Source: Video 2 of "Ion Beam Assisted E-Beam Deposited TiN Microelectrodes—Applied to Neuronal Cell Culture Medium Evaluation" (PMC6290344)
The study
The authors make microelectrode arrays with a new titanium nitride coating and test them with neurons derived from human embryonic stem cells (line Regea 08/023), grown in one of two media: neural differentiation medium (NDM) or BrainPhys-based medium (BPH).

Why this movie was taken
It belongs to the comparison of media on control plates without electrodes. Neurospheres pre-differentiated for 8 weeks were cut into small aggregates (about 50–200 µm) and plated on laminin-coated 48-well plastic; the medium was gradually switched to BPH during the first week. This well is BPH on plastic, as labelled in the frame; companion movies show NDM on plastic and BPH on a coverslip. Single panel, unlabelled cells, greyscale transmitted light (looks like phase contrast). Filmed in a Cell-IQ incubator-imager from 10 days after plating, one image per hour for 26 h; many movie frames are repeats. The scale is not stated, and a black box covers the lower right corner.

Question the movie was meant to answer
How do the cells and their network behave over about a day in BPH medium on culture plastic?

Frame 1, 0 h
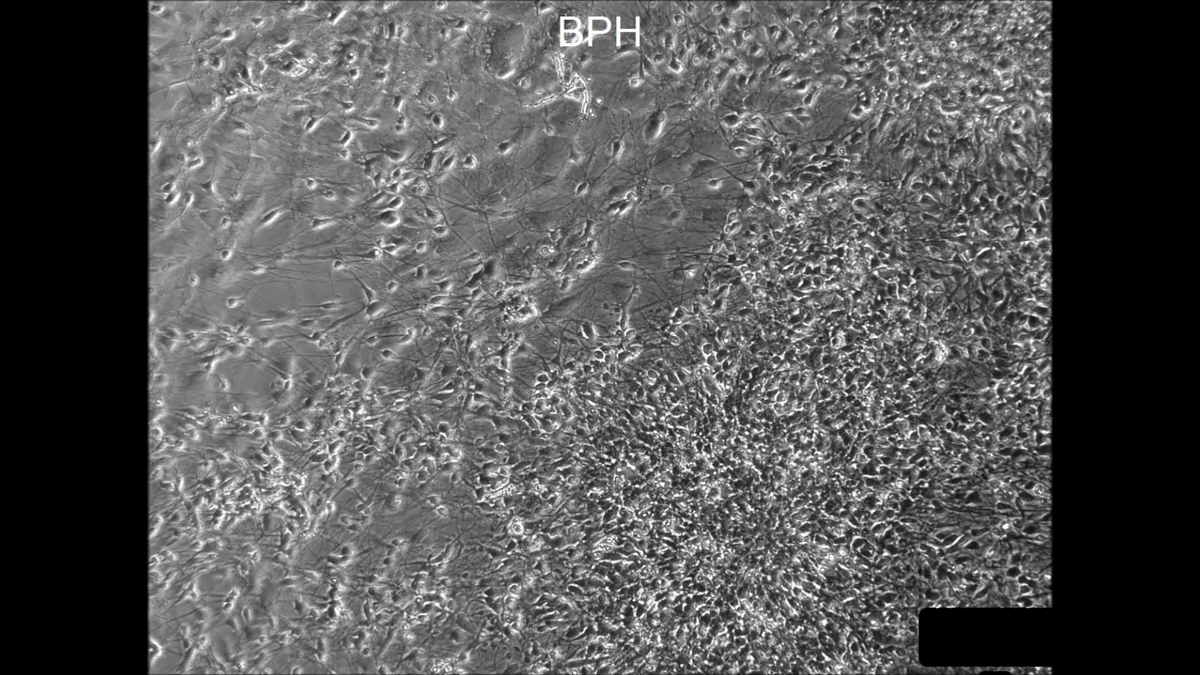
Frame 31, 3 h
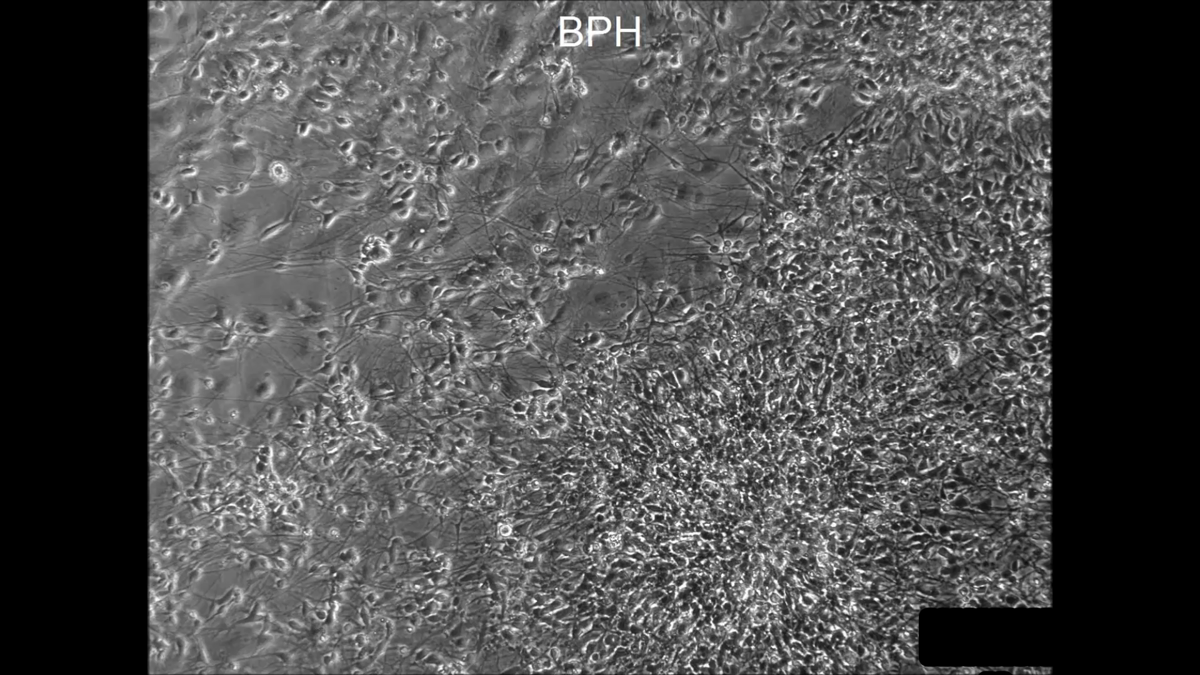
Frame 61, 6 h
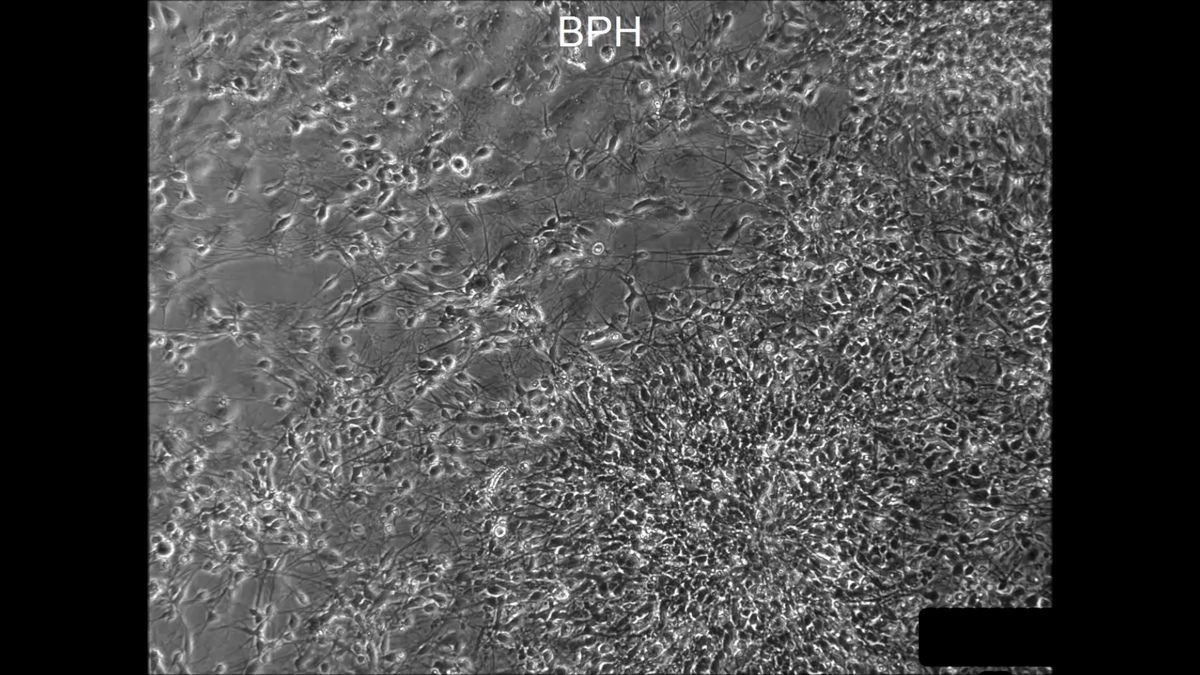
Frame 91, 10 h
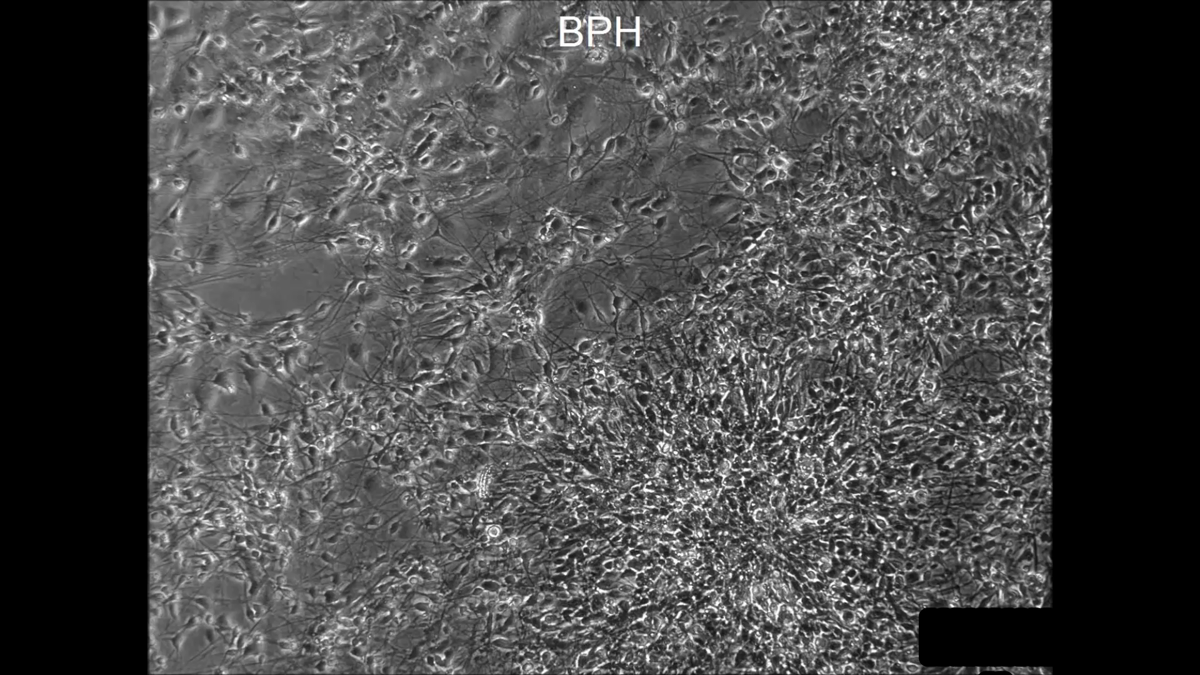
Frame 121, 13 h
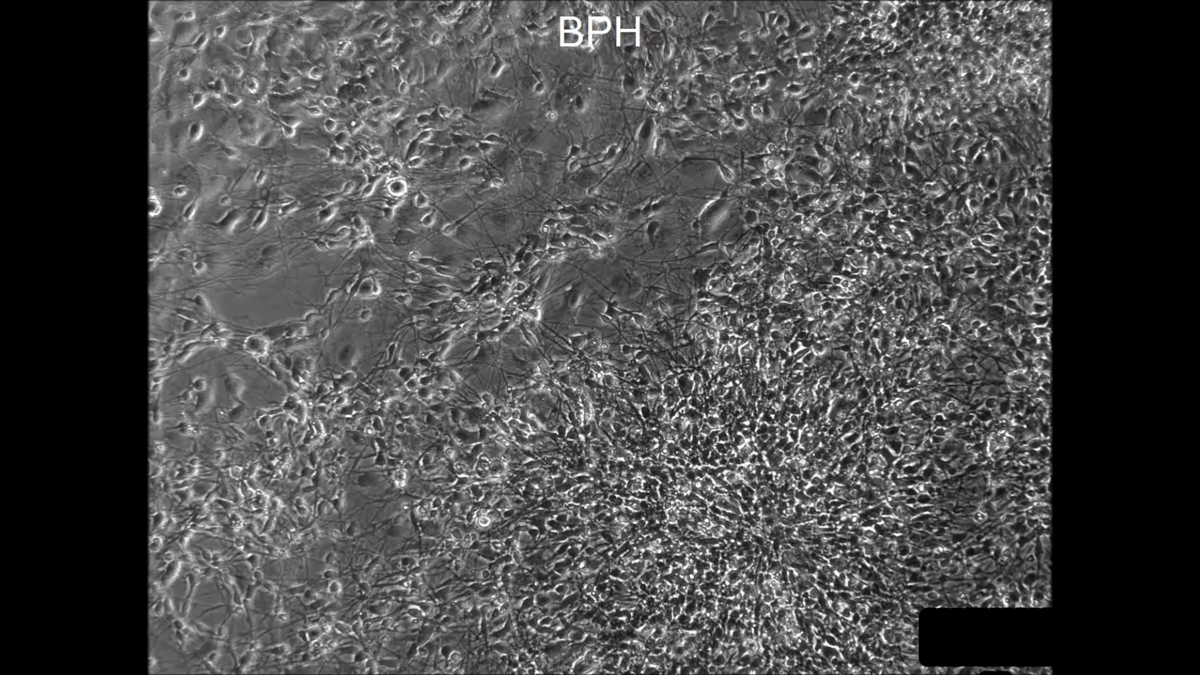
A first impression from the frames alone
A striped, comb-like body persists at the dense zone's margin and turns through a large angle over the day. Seen in frames: a small body of about three parallel bright lines, beaded in some frames, lies at nearly the same site at 0-2 h, 4-10 h and 14-26 h. It is lost or unclear there at 3 h and 13 h, when similar marks appear deeper in the dense zone, though I cannot say these are the same object. Its stripes run shallowly or obliquely up to the right early on, near horizontal at 4 h, oblique at 6-9 h, nearly upright at 10-14 h, and lean the other way from 16 h to the end. So it reorients by a large angle with some back-and-forth, while its position changes little. It keeps its striped form and does not visibly multiply. The earlier notes do not mention it. Inference: it could be a rigid inclusion (plastic shaving, fibre or crystal left from cutting or plating) held by the layer and turned by passing cells, which would make it an accidental probe of local torque in the sheet. It could instead be biological: stacked parallel processes, a striated cell, or a chain-like contaminant. Lack of visible growth weakens the contaminant reading. The even stripes could partly be diffraction fringes round a single object.

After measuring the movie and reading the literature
A small ribbed object turns among the cells
In one well, one stiff-looking, banana-shaped, ribbed object among human neural cells changes position and turns through a large angle over a day; it is most probably debris, and what turns it was not shown.

One test central to the suggested use came out unsupported. If the object were a probe of local torque, it should turn with its neighbours. Over 11 measurable steps the correlation was 0.50, too weak for that number, and neighbour matches were no better than at random sites. An earlier version also failed, although it recovered an artificial rotation. Images 1-3 h apart are too different to settle it.

What is seen is a real object, though not a stationary one. There are 16 distinct images. The curved body is visible by eye in 11; a different-looking striped mark is there in the first 3; it is lost in 2, at 3 h and 13 h. Ten aligned crops show a similar banana shape about 32 px long, with beaded rows mostly 3-4 px apart and, in most, one blunt and one granular end. Fitted curvature varies, so strict rigidity is likely rather than proven.

Automatic matching gives mixed support. One template found the body as best match in 5 of 15 other images and second in 1, and failed or ranked it low in 9. Chance scores elsewhere reach 0.58, so only two matches stand clear. An averaged template worked in 2 of 6.

The axis goes from 0 deg at 4 h to about 80 at 10 h, about 276 at 14 h, 336 at 20 h and back to about 312. The body also moves about 37 px between 10 and 14 h. Unmirrored matches win 25 of 30 early-late comparisons, favouring turning in plane, but these share three early images, one of which mostly prefers mirrored in one direction of comparison. Direction across the gap is unknown.

The likeliest identity is inert debris. The body does not follow nearby fibres, its rows run along its length, unlike muscle bands, and it does not grow. Optical fringes, a dead or dormant spore and an unknown material remain open. That cells push it is inference.

Neither companion movie showed a convincing second example, with a detector that can miss it. The source text passages, Figures 5 and 7 and the supplement do not show it. The nearest paper opened tracks nanorod orientation in cells; what remains is one incidental, unidentified particle, of low biological interest.

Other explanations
1. Stack of neurites or processes: about 5%. For: bright parallel lines, varying fitted curvature. Against: similar shape with two different ends in most crops; does not follow local fibres.

2. Striated muscle cell: about 3%. Against: lines run along the long axis, whereas sarcomere bands cross it. Actinin not tested.

3. Live microbe, spore or cell chain: about 12%. For: curved, beaded look. Against: no growth in 26 h. The listed penicillin/streptomycin would not stop a fungus. A dead spore counts as debris. DNA stain not available.

4. Fringes round one smooth curved rod: about 10% for all rows. Outer rows may well be fringes; beading and unequal ends suggest the inner rows are partly real. Needs a focus series, which cannot be run.

5. Different objects at different times: low from 4 h on, because the shape recurs; open for 0-2 h.

6. Compression or splicing artefact: rejected; the body recurs in independent images at different places and angles.

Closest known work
PMC5638882 (opened by keyword) is the nearest paper opened: gold nanorods followed in position and angle in live cells. Same: the orientation of an elongated particle is tracked in living cells. Differs: engineered nanoscale probe, single cells, millisecond sampling, calibrated angles. Left as new here: only the incidental sighting of one larger unidentified object turning within a neural cell layer.

PMC4686989 (listing only): model of coherent rotation of cell sheets; about cells, not an inclusion.

PMC12048446 (listing only): rotation of curved micro-plastic fibres in turbulence; no cells.

No paper on an accidental inclusion turned in a neural layer appeared in the searches, which cover titles and abstracts only.

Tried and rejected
Stripe detector over the field: not specific; the dense zone and Video 1 cell clusters score higher. A first version gave no output. Averaged leave-one-out template: 2 of 6. Single template: 5 of 15 best, 1 second, 9 not. Neighbour-rotation test, two versions: no usable link to body rotation. Mirror test: 25 of 30 for in-plane, 5 against. 'Similar marks deeper in the dense zone' at 3 h: ordinary cell edges. Not possible here: focus series, polarised light, staining, finer time sampling.

